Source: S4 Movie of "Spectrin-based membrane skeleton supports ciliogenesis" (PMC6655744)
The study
The authors use genome editing to put human disease-associated mutations into the spectrin genes of the nematode Caenorhabditis elegans, and examine what this membrane skeletal protein does in cells and in development.

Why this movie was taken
It is one of a set of embryo movies comparing tagged normal and tagged mutant spectrins during embryonic elongation. This embryo carries GFP::UNC-70 (beta-spectrin), tagged at the endogenous gene, with a 9 amino acid in-frame deletion (H590-L598) modelled on spinocerebellar ataxia type 5 (label: SCA5 9aa Del). Homozygous animals were used for the phenotype analyses. Single panel, spinning disk confocal, one fluorescence channel shown inverted: darker means more GFP-tagged UNC-70. One frame every 2 min, printed clock 0 to 60 min; 0 min is the comma stage. The scale bar is unlabelled in the movie; it is probably 5 µm, as in the matching figure. A movie of GFP::UNC-70 without the deletion is the comparison and is not shown here.

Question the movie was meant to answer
How do the shape and length of an embryo with this beta-spectrin deletion change over this hour, and where is the tagged protein seen?

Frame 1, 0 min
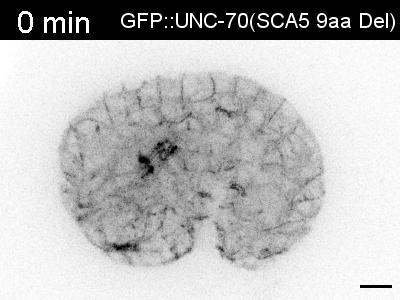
Spectrin is about to be tested as part of the machinery that squeezes a *C. elegans* embryo into a worm. Known from other work: alpha-spectrin (SPC-1) pairs with UNC-70 to form tetramers that link actin to lateral and basal membranes, while the other beta-spectrin, SMA-1, works apically. During elongation, actomyosin in the epidermis, strongest in the lateral seam cells, tightens around the circumference, and actin bundles, junctions and spectrin spread that force so the body narrows and lengthens. Body-wall muscle contraction is needed later, past about twofold. The deletion removes nine residues from UNC-70's repeat-containing rod, and could weaken the network by altering its fold, actin binding or membrane recruitment.

The embryo is now at comma stage: a ventral cleft separates two lobes, the larger probably the head, and the body is still short and thick. Mutant UNC-70 still reaches membranes, outlining a row of cells along the dorsal side, probably epidermis, but these outlines are thin and broken over a diffuse haze. In the matching embryo without the deletion, membranes stand out about 1.5 times more sharply from the haze, so the mutant protein may be held at membranes less well, although different focal planes could also explain it. A patch near the head margin probably belongs to the forming sensory bundle at the nose, which the unmutated embryo also shows. The strongest signal sits in clusters deep in the larger lobe, more conspicuous than anything there in the unmutated embryo; closely packed membranes of particular cells or protein aggregates could produce them.

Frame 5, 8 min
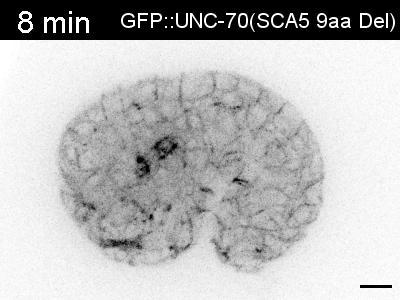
The embryo has barely begun to elongate. The body keeps its short, thick comma outline, and the ventral cleft reaches only slightly deeper between the lobes as the presumed tail tip edges along. The epidermis is probably just starting to build circumferential actomyosin tension. The matching embryo without the deletion also changes little in its first eight minutes, so nothing here marks a delay.

Mutant UNC-70 remains on the same dorsal cell borders, still thin and patchy, so enough protein stays at membranes to keep marking cell contacts. The deep clusters hold their places, and the one nearer the dorsal side now reads more clearly as a beaded ring around a pale centre. That pattern favours membrane around a cell or small group of cells over a solid aggregate, though it does not exclude aggregates along that membrane. The patch near the head margin lengthens steadily along the surface. Known from other work: at comma stage the amphid neurons form a rosette whose dendrite tips are carried to the nose in a tight bundle by the migrating epidermis (PMC6400498), so this streak is probably that bundle extending. A few bright spots and a very faint oblique line emerge deeper in that lobe; spectrin could be gathering on processes growing there, or cells could be moving through the focal plane.

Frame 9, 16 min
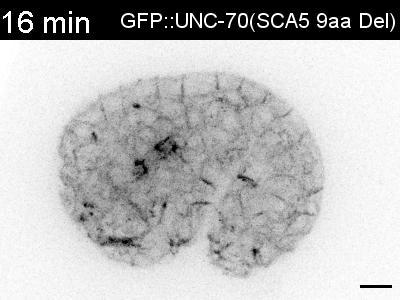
The embryo is lengthening, but only slightly. Its tail lobe extends a little further and swings toward the head lobe, so the ventral cleft narrows and its inner end continues as a thin pale seam. This fits early circumferential tension in the epidermis, which would squeeze the body and push the tail forward along the ventral side, although myosin and actin are not visible here. Overall the body remains comma-like and thick; the matching embryo without the deletion is also still comma-like at this time.

Mutant UNC-70 keeps marking the dorsal cell borders, so these contacts persist as shape change begins. In the head, the faint oblique line strengthens behind the nose patch. Known from other work: nerve-ring assembly starts between the bean and comma stages (PMC5874040), and the unmutated embryo carries a similar line, so this may be the young nerve ring. Near the cleft, short membrane streaks become sharper: one at its apex lengthens into a thin line, and one on the tail side thickens. A spot in the tail lobe also strengthens. Spectrin may be concentrating at these contacts, or membranes may be turning edge-on as the tissue bends. The deep clusters stay put, though the ring is less distinct, and the head-margin patch has stopped lengthening.

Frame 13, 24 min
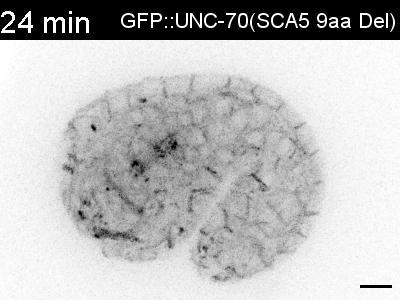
The embryo's elongation becomes easier to see, mostly after 20 min. The tail lobe pushes about 2–3 µm along the ventral side toward the head, and the cleft closes to a narrow oblique seam between apposed surfaces. The dorsal cell borders slide a micron or two tailward while the deep clusters barely move. This could be an outer layer stretching as epidermal tension narrows the body, but structures near the body's centre would also move least if the embryo rolled in its eggshell, and the nose streak shifts in the same rotational sense. The embryo is still thick and short of twofold. Its midline has grown from roughly 57 to 64 µm since comma stage, about the same gain as in the matching embryo without the deletion (63 to 71 µm).

Mutant UNC-70 stays on the moving borders, so these contacts travel without obvious tearing. More outlines appear in the tail half. The oblique head line sharpens and at 20 min curves round toward the nose streak, more like a nerve ring meeting a dendrite bundle than a plain cell border; the join then becomes faint. The dorsal cluster's ring breaks into dots and weakens, and the tail spot fades, so neither behaves like a fixed, stable aggregate, though both could be leaving focus.

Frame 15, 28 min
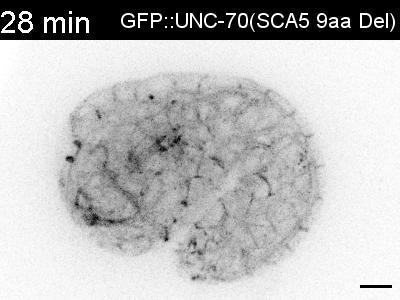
The embryo keeps elongating slowly: its tail lobe advances about 2 µm toward the head and narrows the ventral gap. Not all of this is lengthening, because the dorsal cell borders slide tailward while the nose streak shifts dorsally, in the same rotational sense. The whole body turns by about 4° in these four minutes, enough to carry the tail roughly 1 µm. Epidermal tension is probably extending the body by the remainder, and it remains thick and short of twofold.

Mutant UNC-70 again links the nose streak to the oblique line, now as a clear loop around an elongated, pale compartment. The unmutated embryo has a comparable arrangement, in which a dendrite bundle from the nose meets the nerve ring, so this is probably the same anatomy seen obliquely; the basal surface of the pharyngeal primordium could still contribute. The dorsal deep cluster regains its ring while its neighbour fades, so the ring's earlier loss was probably focal drift. Two spots on the anterior head surface become compact and strong; folded membrane or local spectrin accumulation could explain them. The dorsal borders look fainter. They weaken in the unmutated embryo too, so this need not be an effect of the deletion.

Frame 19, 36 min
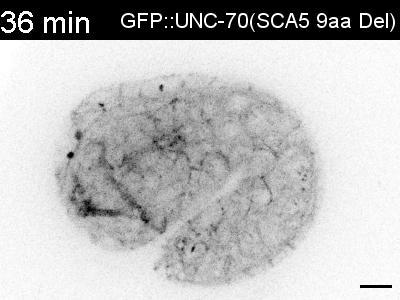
The embryo keeps lengthening, which fits sustained circumferential tension in the epidermis. Its tail advances about 3 µm beneath the head, and the apposed ventral surfaces now form a longer, straighter seam, bringing the body to roughly 1.5-fold. Rotation contributes again: spots on the anterior and dorsal surfaces and the nose streak shift 1–2 µm in the same sense, but the tail travels further. The midline is now roughly 73 µm, against 84 µm in the matching unmutated embryo, which has gained more since 24 min; the lag may be starting, though the difference is close to tracing error.

Mutant UNC-70 forms a sharper, straighter oblique band that extends to the ventral head surface beside the cleft and ends there in a small hook. The compartment I described as outlined therefore now looks like a wedge between two converging structures. The unmutated embryo has the same layout, and it matches a nerve ring curving into the ventral cord with a sensory dendrite bundle running to the nose. Mutant spectrin thus still enters growing neuronal processes, if that reading is right. The ring-like dorsal cluster becomes diffuse and joins a faint arc, again favouring membranes over a solid aggregate. The dorsal borders stay faint.

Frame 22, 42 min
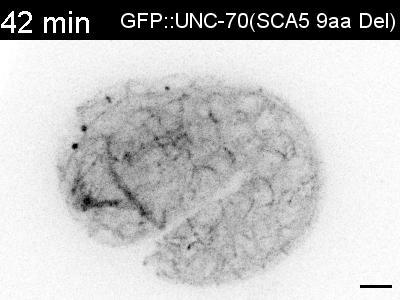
The embryo continues to lengthen, though the net gain is small. Its tail tip advances about 2 µm beneath the head, while spots on the head surface travel more than 1 µm dorsally in the same rotational sense, and the ventral head edge barely moves. The body turns by about 3°, which would carry the tail just under 1 µm, so epidermal tension probably supplies the rest, a little over half. The body stays near 1.5-fold and thick.

Mutant UNC-70 now draws the oblique head band as a smoother line, continuous with its dorsal segment, which was separated by a gap at 36 min. Bundled nerve-ring processes coming further into the focal plane would look like this. The deep dorsal cluster spreads into a beaded arc reaching toward that band, more like the edge of a cell group than one ringed cell, as I first suggested. Some dorsal borders sharpen again, so their earlier fading was at least partly focus rather than progressive spectrin loss.

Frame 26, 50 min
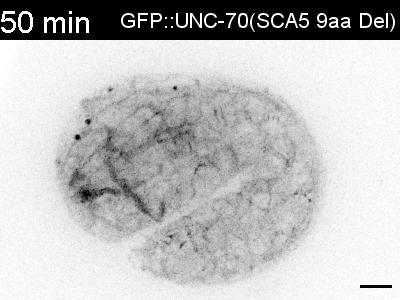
The embryo is still lengthening, but slowly. Its tail tip gains about 2 µm beneath the head, while the anterior surface spots and the nose streak shift 1–1.5 µm in the rolling direction seen before. Roughly 1–1.5 µm of the tail's advance is therefore likely to be extension driven by epidermal tension. The body stays near 1.5-fold and thick, with the ventral surfaces apposed along a straight seam. Its midline is about 77 µm; the matching embryo without the deletion has reached about 92 µm, so a lag is becoming more likely.

Mutant UNC-70 now shows more of the head's internal architecture. The streak from the nose meets the oblique band, whose ventral end turns back beside the cleft as a sharpening hook. In the unmutated embryo the same three parts are the dendrite bundle, the nerve ring and its turn into the ventral cord, so the mutant has probably built the same layout. The deep dorsal arc also reaches toward the band and could outline a neighbouring group of cells. The band's dorsal gap reopens at 46–48 min before narrowing, so focus affects how continuous it looks. Mid-body borders blur again, probably for the same reason.

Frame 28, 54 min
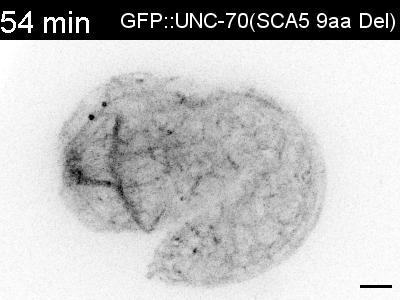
The embryo has probably begun to twitch. It hardly changes until 52 min, then within two minutes the head tips back, the dorsal surface behind it buckles inward, and the ventral cleft opens. Head spots shift dorsally by about 4 µm while the tail tip withdraws by a similar distance or slightly more. Rolling as a rigid body would not move head and tail apart this way. Contraction of dorsal body-wall muscle is the likeliest cause; in wild type, muscle starts contracting at about 1.75-fold (PMC3986101), and the matching unmutated embryo swings its nose by 50 min. The muscle clock thus seems close to normal in a shorter body. Muscle is not labelled, however, and one frame cannot show a rhythm. The tail's retreat is therefore a change of posture, not lost elongation.

Mutant UNC-70 still marks a continuous dorsal-to-ventral band, its branch to the nose and its ventral hook, so these structures withstand the bend. Fine lines now run back from where branch and band meet, as the unmutated embryo's dendrite bundle does on its way to the cell bodies behind the ring, which strengthens the neuronal reading. The deep arc disperses as tilting changes the optical section, so spectrin loss cannot be inferred.

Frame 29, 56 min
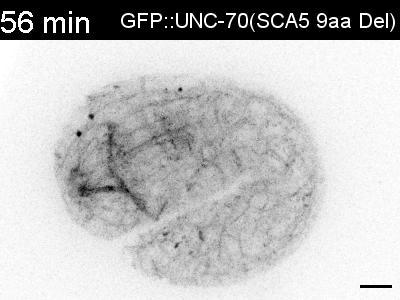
The embryo has straightened out of its bend, which strengthens the case for a twitch: what muscle probably pulled in, it has now let go. The dorsal dent disappears, the head spots swing back ventrally by about 3 µm, and the tail slides some 5–6 µm forward under the head, closing the cleft to a narrow seam. The body returns almost exactly to its posture at 52 min, so the bend left little lasting change of shape. Relaxing muscle, elastic recoil of the epidermis and confinement by the eggshell could all drive this return. One bend and recovery still cannot establish a rhythm, and the tail's rapid advance is mostly regained posture, with about 1 µm at most of new travel.

Mutant UNC-70 keeps marking the head band, its branch and its ventral hook, so the presumed nerve ring and dendrite bundle survive both bending and release without visible rupture. The deep dorsal arc returns, supporting tilt over spectrin loss as the reason it dispersed. A fine line now joins that arc to the band; it could be a neuronal process or the border of a cell group.

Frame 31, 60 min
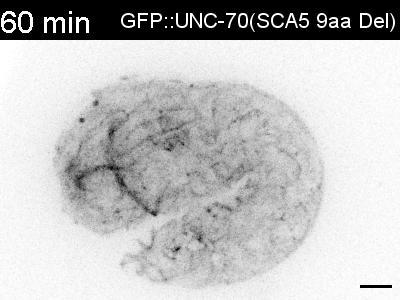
The embryo has probably twitched again, which strengthens the case for active muscle, though irregular sampling of a fast movement cannot reveal a rhythm. It changes little until 58 min; by 60 min the head spots have shifted about 2 µm dorsally, the front of the cleft has opened and its inner end has shortened. The tail does not withdraw as it did at 54 min, so this bend differs. The tail tip turns ragged, with short projections and curved membrane lines. The unmutated embryo carries similar projections at its tail tip, so these are probably epidermal folds there that have turned into focus, not damage.

Mutant UNC-70 still marks the head band and ventral hook, while the branch bows into an arch, so these structures deform without visible rupture. The deep dorsal cluster becomes compact again.

Over the hour, the embryo has gone from comma to a little over 1.5-fold. Its midline grew from about 57 to 79 µm (measured before this bend), roughly 1.4 times, while the matching embryo without the deletion grew from about 63 to 103 µm, roughly 1.6 times. The mutant therefore elongated less, with most of the gap opening after about 24 min. These are hand-traced lengths from one embryo each, so the comparison is supportive rather than conclusive.

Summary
Spectrin is thought to spread the actomyosin force that squeezes the epidermis and lengthens the embryo. Force, actin and myosin are not visible here. At 0 min the embryo is comma-shaped, and mutant UNC-70 marks thin, patchy borders between dorsal, probably epidermal, cells, with stronger clusters deep in the head. The body changes little until about 20 min. The tail then advances beneath the head and the ventral cleft narrows to a seam, reaching roughly 1.5-fold by 36 min. Later gain is slower, and the whole body turns by nearly 20° between 16 and 50 min, which accounts for about a third of the tail's travel. From 8 min a faint oblique line forms in the head, and from 28 to 50 min UNC-70 outlines a dorsal-to-ventral band with a ventral hook and a branch to the nose, probably nerve ring, ventral cord and amphid dendrites. At 54 min the embryo buckles dorsally, recovers its posture by 56 min and bends differently at 60 min, probably because muscle has begun to contract. The head band deforms without visible rupture. The deep clusters change from ring to arc and back, which fits membranes crossing focus better than solid aggregates.

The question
The embryo goes from comma (0 min) through closing cleft (24 min) to roughly 1.5-fold (36 min), then gains slowly and stays thick through 60 min. Its midline grows from about 57 to 79 µm (1.4 times), against 63 to 103 µm (1.6 times) in the matching embryo without the deletion. The two gain similarly until 24 min and diverge afterwards. Hand tracing in one plane, rolling, one embryo each and the mutant's smaller outline (about 42 µm against 55 µm end to end) limit this. Tagged UNC-70 is seen at dorsal cell borders (0 and 24 min), in deep clusters, as scattered puncta, over a diffuse haze and in the head band (36, 54 and 60 min). The deletion therefore does not abolish membrane association. Fine structures stand out from the haze only about two-thirds as strongly as in the unmutated embryo throughout the hour, which suggests weaker membrane retention, though focal plane could contribute.

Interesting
1. The head band, its ventral hook and its branch to the nose (36–60 min) are probably the nerve ring, its entry to the ventral cord and the amphid dendrite bundle. The unmutated embryo has the same layout, and nerve-ring assembly begins before comma stage (PMC5874040) while amphid dendrites extend from it (PMC6400498). Mutant spectrin would then still enter growing neurites. Confidence is moderate to high for the anatomy. Neuronal membrane markers with full z-stacks would confirm it.

2. Dorsal cell borders, clear at 0 and 24 min, are mostly lost by 60 min. They weaken in the unmutated embryo too, so the deletion need not be the cause. Besides focus or bleaching, dorsal epidermal cells may be fusing, in a wave that ends by twofold in wild type (PMC7151205). Confidence is low, because some borders returned at 42 min. A junction marker such as AJM-1, with and without the fusogen EFF-1, would test this.

3. Probable twitching starts by 54 min in a body only about 1.4 times its comma length, close to the 50 min at which the longer unmutated embryo first swings its nose. Muscle normally starts near 1.75-fold (PMC3986101), so it may mature on schedule while epidermal elongation lags. Confidence is moderate for twitching and low to moderate for uncoupling. Imaging every second with a muscle marker, alongside age-matched controls and a paralysed mutant, would test both.

